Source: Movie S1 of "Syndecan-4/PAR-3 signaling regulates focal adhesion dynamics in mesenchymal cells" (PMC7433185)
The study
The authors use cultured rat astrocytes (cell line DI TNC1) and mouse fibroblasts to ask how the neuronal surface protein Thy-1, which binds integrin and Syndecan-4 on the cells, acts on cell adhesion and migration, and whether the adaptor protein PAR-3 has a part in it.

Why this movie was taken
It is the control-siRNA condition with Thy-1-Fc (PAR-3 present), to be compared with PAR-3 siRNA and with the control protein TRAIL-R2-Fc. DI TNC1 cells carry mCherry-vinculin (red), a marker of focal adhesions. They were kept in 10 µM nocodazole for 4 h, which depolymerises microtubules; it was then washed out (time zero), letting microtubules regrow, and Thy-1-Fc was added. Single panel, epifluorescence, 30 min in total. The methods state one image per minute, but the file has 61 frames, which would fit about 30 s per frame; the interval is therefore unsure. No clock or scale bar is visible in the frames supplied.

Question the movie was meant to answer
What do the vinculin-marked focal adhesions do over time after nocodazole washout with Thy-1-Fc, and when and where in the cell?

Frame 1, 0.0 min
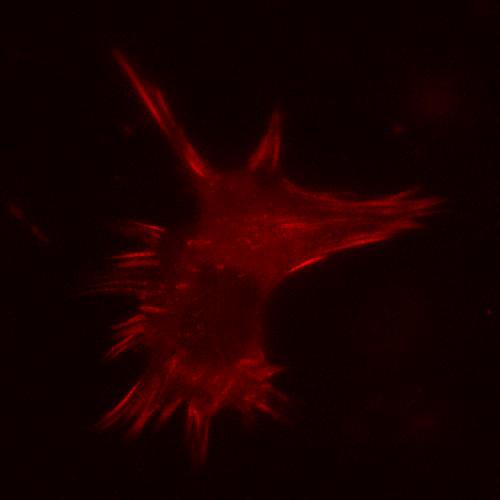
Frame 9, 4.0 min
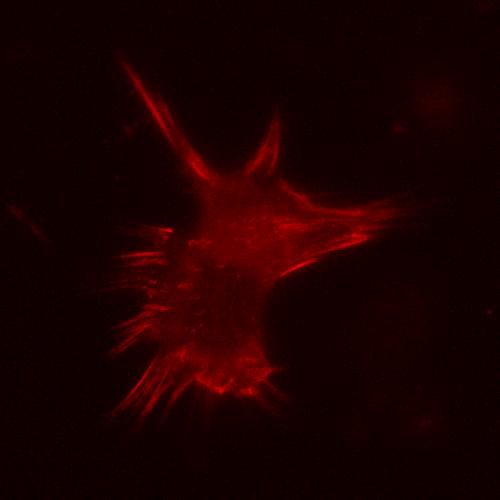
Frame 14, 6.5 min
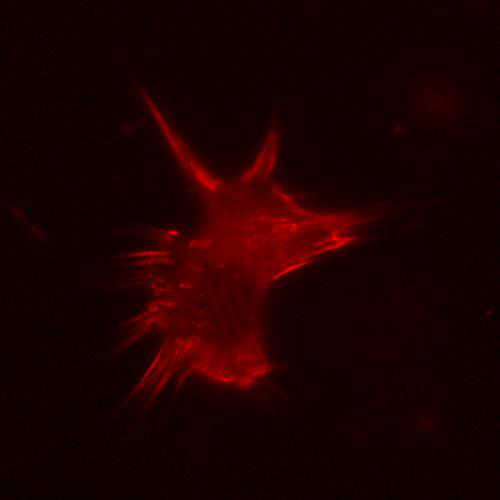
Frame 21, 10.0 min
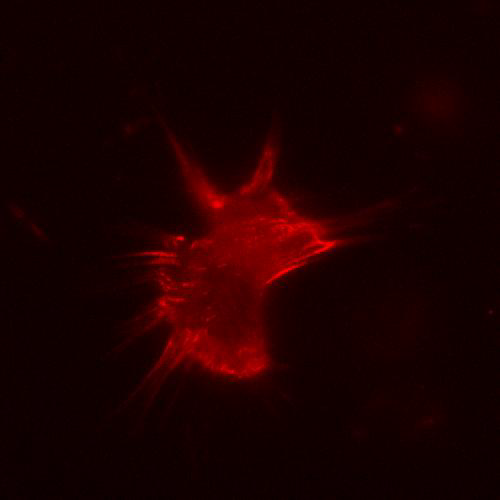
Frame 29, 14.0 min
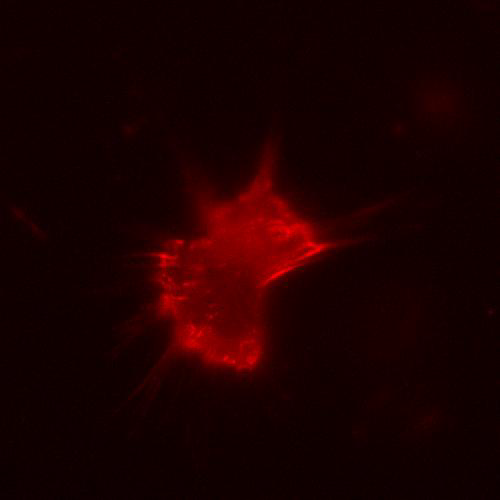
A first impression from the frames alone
The most distant adhesions release first, at two separated sites at nearly the same time, while inner plaques persist. The frames show a quiet first 1.5 min. The lower tip and the broad-process tip, on widely separated parts of the cell, then start withdrawing by about 2-3 min. The narrow processes follow, and small inner plaques stay visible past 12 min. If each adhesion dissolved when microtubules regrown from near the nucleus reached it, inner sites should be met first and distant tips last. The near-synchronous, tip-first order fits a cell-wide rise in pull, with the tips failing first, better than site-by-site microtubule arrival. That rise could come from residual GEF-H1/RhoA activity or from Thy-1 acting through RhoA/ROCK. The mechanism is inference: surviving microtubule fragments, non-centrosomal regrowth or different adhesion maturity could also give this order.

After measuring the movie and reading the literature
Astrocyte adhesions slide inward as the cell retracts
In the one cell filmed, all 11 edge tips followed began pulling in within about four minutes, in 7 of 11 the adhesion label stayed largely intact while sliding inward, and the most distant tip was not the first to go.

What cannot be settled comes first. This is one cell; microtubules, RhoA and force were not imaged; no second movie has the same treatment. The mechanism is therefore untested.

What is seen is an astrocyte pulling itself in. The first reader saw two separate tips let go almost together while inner plaques stayed, and that is real. The headline, most distant first, is not. All 11 tips I followed began to withdraw between 1.5 and 4.0 min, 7 of them by 2.0 min. The lower tip (1.5) and broad process (2.0) were early, but so were side tips half as far from the nucleus, and the longest process waited until 3.0 min. Onset showed no relation to distance (rho 0.19, p 0.58); eleven tips make a strong distant-first order unlikely but leave a near-first one possible (interval -0.39 to 0.69). Of 73 adhesion patches, the eight nearest the nucleus lost half their contrast at a median of 12.5 min, the rest at 3-5 min. Without those eight the trend is not significant: two classes, a moving rim and a protected interior.

The rim adhesions mostly travel. In a window that moves with the tip, contrast at 6 min is 0.96 of its start, against 0.22 at the original place, and 7 of 11 tips keep at least 0.8. The footprint falls to 47% while most fluorescence remains.

Sliding is not all. Four of 11 tips, including both named ones, lose label as they move. Between 20 and 45 of 73 patches fade more than a minute before the edge reaches them, and most inner plaques fade without being passed by the edge. True disassembly, or blur as the cell thickens, must add to retraction.

A cell-wide pull fits, and Thy-1 is known to make this cell line contract. A simple nearest-first microtubule wave fits poorly, since inner plaques go last, but is not refuted. Local microtubule-triggered contractility, which makes single adhesions slide and vanish, could act at many sites in parallel. Stress or mitotic rounding remains possible.

None of the other three movies shows a distance order or halves its area. The paper gives disassembly times and counts, not order, sliding or area; its printed fixed Thy-1 astrocytes still look spread at 5 min. The residue is a caution: in this cell, fixed-place adhesion loss is partly retraction. Tubulin or EB3 with vinculin, cell area measured, with and without ROCK inhibitor, in many cells, would decide.

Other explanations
1. Nearest-first microtubule arrival dissolving adhesions, as sole cause: about 12%. For: losses by 15 min after washout are known; among 11 tips a near-first order is not excluded (interval up to 0.69). Against: the nearest plaques go last and adhesions slide. Delay from washout to first frame and regrowth sites unknown.
2. Microtubule contact or withdrawal triggering local contractility and sliding: about 20%. For: shown at single adhesions. Against: onset over the whole rim within 2.5 min suggests a global cue, but many parallel local events would look alike. Overlaps with the main explanation.
3. Tip-first failure under tension: about 10%. For: lower and broad tips early and fast. Against: farthest tip late, no distance dependence.
4. Mitotic rounding, stress or phototoxic detachment: about 15%. For: one cell, irreversible rounding, 4 h nocodazole. Against: a nucleus-like dark area persists; the TRAIL cell keeps area 1.01. Viability was not shown.
5. Drift, focus or bleaching: under 5% for the early order; late blur does rise.
6. Greater maturity or lower load of inner plaques: about 15% as a contributor, untested.
(Not mutually exclusive.)

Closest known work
Nearest: PMC11217342 (opened): microtubule targeting to and withdrawal from one adhesion raises local GEF-H1/ROCK/myosin traction, and the adhesion slides inward and disassembles. Same: sliding before loss. Differs: one illuminated adhesion, HT1080, no Thy-1. Left as new: only that, in one Thy-1 washout cell, the whole rim retracts together while inner plaques stay.
PMC8419233 (opened): Thy-1 increases DI TNC1 contraction, RhoA/ROCK/MLC discussed; no washout.
PMC10720913 (opened): review; excessive tension causes abrupt loss of adhesion and detachment.
PMC6435757 (opened) and PMC2270904 (opened): washout gives adhesion loss by 15 min; no centre-to-edge order in passages read.
Not opened: PMC4272306, PMC7399486 (abstracts only). Ezratty 2005 seen only as a citation.

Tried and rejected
Distance as predictor of tip onset: four definitions, none significant, low power. Distance among the outer 65 patches: not significant. Pure edge sweep as the full account: rejected, 20-45 of 73 losses come over 1 min too early. Pure sliding without loss: rejected, 4 of 11 tips lose label. Other cell centres: trend kept, so not the cause. Drift, saturation, repeated frames. Same patch analysis in S2-S4: losses detected in S2 and S4, no distance order. Track lifetimes discarded (nearest-peak jumps). Faster tips had earlier onsets (rho=-0.64, p=0.035), but a fixed 5-px criterion produces this in part, so no claim is made.

